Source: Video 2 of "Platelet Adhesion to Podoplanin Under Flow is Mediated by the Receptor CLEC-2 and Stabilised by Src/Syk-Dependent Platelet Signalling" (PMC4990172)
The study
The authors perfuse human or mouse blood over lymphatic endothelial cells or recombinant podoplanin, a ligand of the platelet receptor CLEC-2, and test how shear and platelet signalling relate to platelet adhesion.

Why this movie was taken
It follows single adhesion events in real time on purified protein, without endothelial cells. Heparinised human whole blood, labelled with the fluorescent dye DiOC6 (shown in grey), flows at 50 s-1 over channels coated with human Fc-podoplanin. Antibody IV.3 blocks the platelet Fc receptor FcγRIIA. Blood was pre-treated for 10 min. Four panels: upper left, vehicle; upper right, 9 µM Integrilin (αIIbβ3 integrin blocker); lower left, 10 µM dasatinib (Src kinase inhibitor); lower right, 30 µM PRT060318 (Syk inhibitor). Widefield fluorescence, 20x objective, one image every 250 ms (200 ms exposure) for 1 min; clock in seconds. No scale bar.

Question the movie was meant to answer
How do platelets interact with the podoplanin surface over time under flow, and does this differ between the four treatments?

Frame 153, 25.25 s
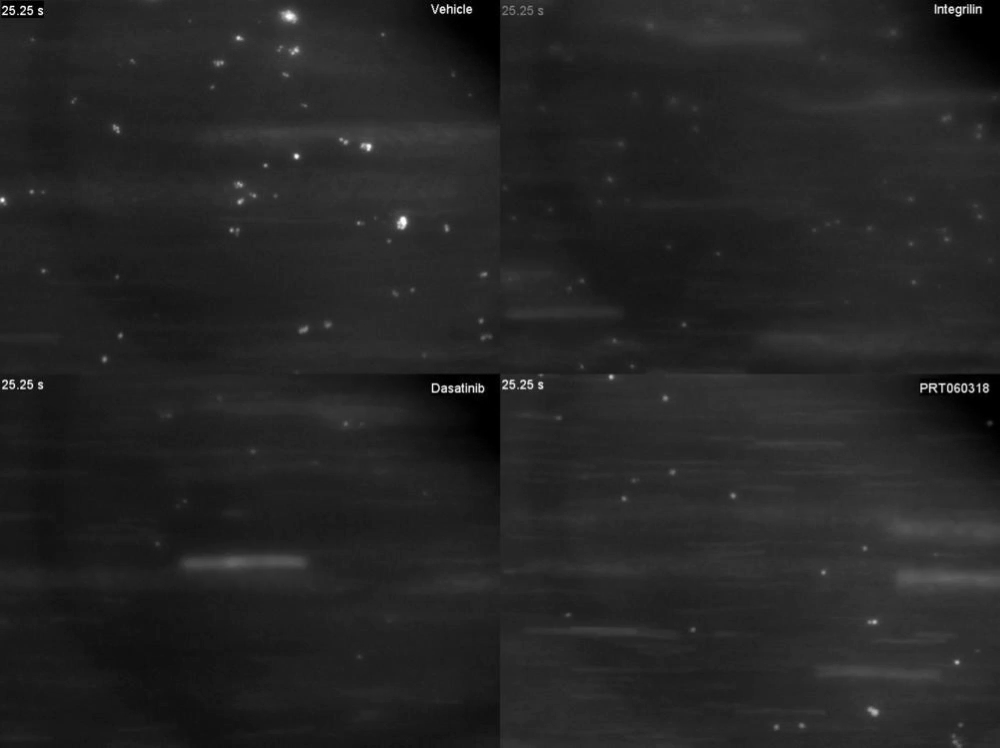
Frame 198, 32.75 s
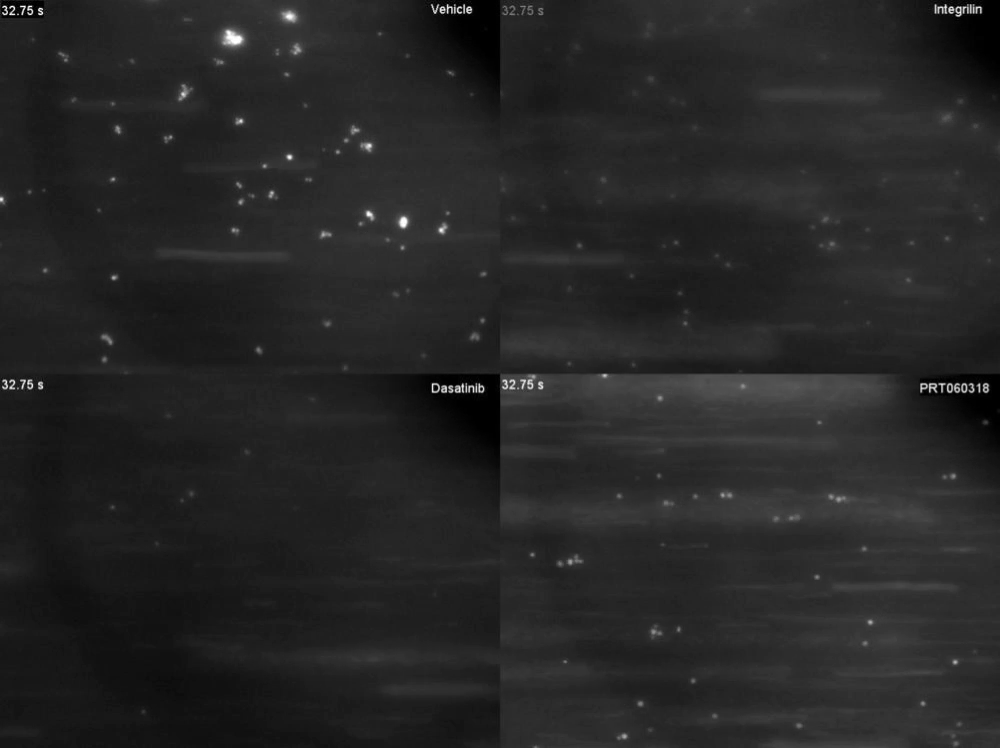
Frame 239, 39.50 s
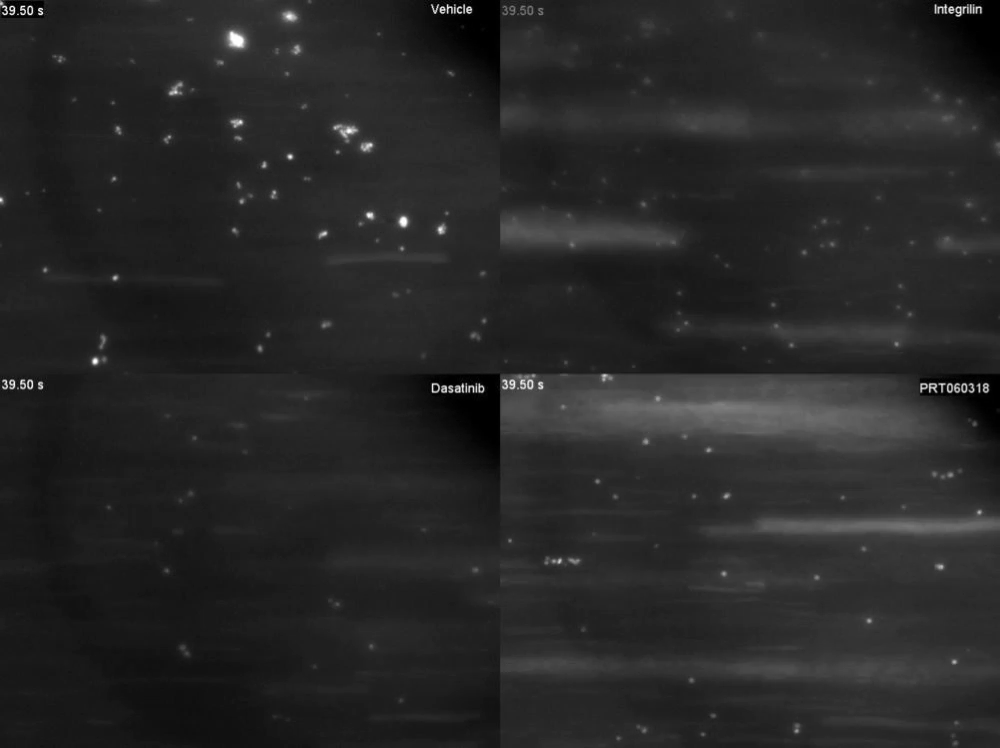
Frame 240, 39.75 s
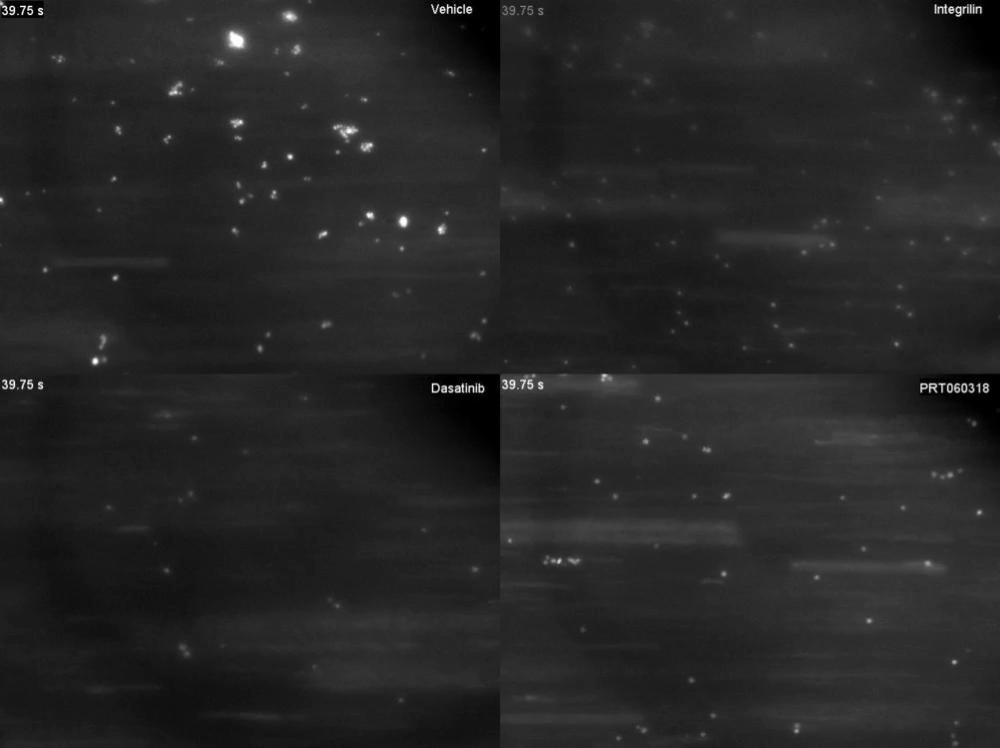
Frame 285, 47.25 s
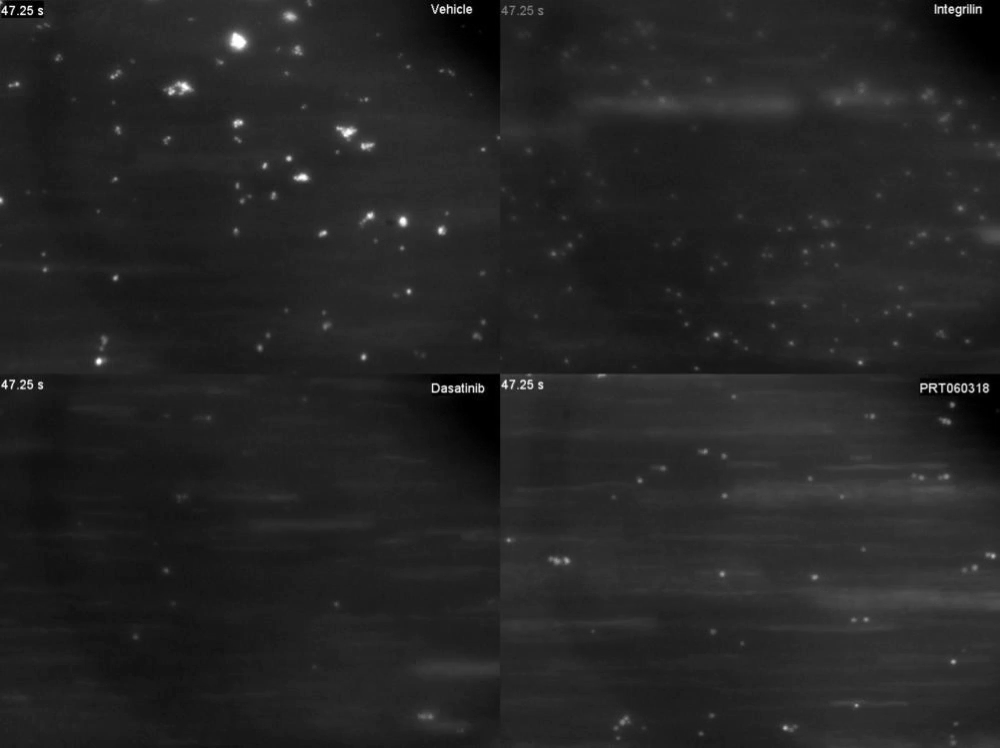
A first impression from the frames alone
With αIIbβ3 blocked, platelets gather in loose neighbourhoods instead of landing evenly, and never compact. Seen: Integrilin-treated platelets rise from about 40 at 25.25 s to about 150 at the end. The close-ups show patches of neighbours separated by nearly empty areas. One patch forms between about 49 and 57 s, and others thicken around platelets that were already held. Neighbours stay separate, and one slipped alone out of a trio. Known: αIIbβ3 normally links platelets, so its block explains the lack of clumps but not the patchiness. Inference: held platelets may help capture others without αIIbβ3, by slowing near-wall flow, by a weak GPIb-VWF contact, or by released ADP or thromboxane priming those passing by. Patchy podoplanin coating or uneven focus could look the same. If landings really cluster around earlier ones, platelets recruit each other independently of the integrin.

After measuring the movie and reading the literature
Integrin-blocked platelets land without detectable mutual recruitment
In one movie of 201 landings with the main platelet-linking integrin blocked, platelets pile up on podoplanin as mostly separate dots, and their landing places show no detectable pull from platelets already held, apart from one marginal patch of 15.

The test that could not be run comes first: neither the podoplanin coating nor flow at the wall was imaged, and no GPIb, ADP or thromboxane blocker was added here, so no cause of uneven landing can be shown. What can be tested is whether held platelets draw in others.

I separated the panels, removed repeated frames, suppressed passing streaks with a running median and tracked held platelets.

The first reader is half right. Integrilin platelets accumulate as mostly separate dots, from 33 tracked at 25 s to 139 at 59 s, and landings speed up. The outlet-side group exists: 13 of its 15 landings came after 40 s, around a platelet already held.

Gathering around earlier landings is not seen as a general rule among 201 landings in this one field. If a held platelet captures others, a site should receive more landings while occupied than before. The rate ratio is 1.06, inside the shuffled range (p 0.27); the same test finds invented recruitment of 10% of landings in 80% of runs and of 20% in all. It is raised in vehicle (1.23), PRT060318 (1.53) and dasatinib (1.75), where the integrin is not blocked, though sliding and clump growth may inflate these. A second test agrees: 87 held neighbours at 4-15 px against 83.1 with shuffled times (p 0.30). Landings show no downstream preference. The other movie, Integrilin on endothelial cells, is null over 441 landings.

Some results point the other way. Landings are crowded at 4-10 px compared with jittered positions (38 against 24-28), though not clearly compared with shuffled times (33.9); creeping platelets probably contribute. A slight 30-50 px excess is uncorrected. The left patch fills late with p below 0.05 in only two of sixteen choices, and was picked after seeing it.

Patchiness then has ordinary candidates. Counts are uneven on a coarse grid, but early and late maps do not differ, as a fixed map predicts, and focus worsens from bottom to top.

The paper reports individual platelets and higher coverage under Integrilin, and rolling before arrest, with field-filling dots. Mouse platelets with another integrin blocker also look uneven across the field. Aspirin with apyrase did not lower coverage on endothelial cells. I found no spacing analysis there or in the literature searched.

Verdict: individual adhesion on an uneven field; recruitment without the integrin is not supported. Seen: counts and null tests. Inferred: the fixed map and its cause.

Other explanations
1. Weak recruitment without the integrin (slowed near-wall flow, GPIb-VWF, secreted priming), about 7%. For: left patch, some platelets stop beside another, landing rate rises, ratio slightly above 1. Against; no downstream preference (42 downstream v 37 upstream; 29 v 28). For ADP and thromboxane, aspirin plus apyrase under Integrilin did not lower coverage on endothelial cells, though coverage is not pattern. No blocker was tested in this movie.
2. A local change over time (focus or delivery in the left patch), about 10%; not separable here. The field-wide rate rise could equally be more platelets reaching the wall (inference).
3. Rolling or creeping platelets counted as landings near others: likely feeds the 4-10 px excess; 97 of 240 tracks creep left; the paper reports rolling before arrest.
4. Residual integrin activity: could explain touching pairs, not the patches (inference).

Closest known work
PMC4990172 (source; opened: passages, all figures): nearest; same experiment, reports individual adhesion without clumps under Integrilin. Left as new: only a largely negative spacing test. PMC4276840 (opened, passages): platelets on mouse lymphatic endothelium at 50 s-1 and podoplanin bilayers; its clusters are receptors under one platelet, not platelets. PMC5409849 (abstract only): upstream surface agonists prime flowing platelets for downstream adhesion; priming by a patterned surface, not by held platelets. PMC4284388 (abstract only): review of VWF-GPIb and αIIbβ3. No paper found that maps landings relative to held platelets with the integrin blocked.

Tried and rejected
Position jitter as the only null: its 4-10 px excess is not significant against shuffled times. End-state pair counts: poor at registering vehicle clumps, so given little weight. Space-time scan: nothing significant in Integrilin. Late-filling rectangles: marginal and choice-dependent. Cross-panel maps: Integrilin correlates weakly with the others (r -0.28 to 0.29), so no single shared optical mask explains it. Other panels under time shuffling: PRT060318 shows a short-range excess in both movies (49 v 32.5; 139 v 108.8), with integrin unblocked; vehicle does in the main movie (79 v 61.7) and marginally in the other (116 v 103.0, p 0.067). First landing script gave no output, rewritten in a check.

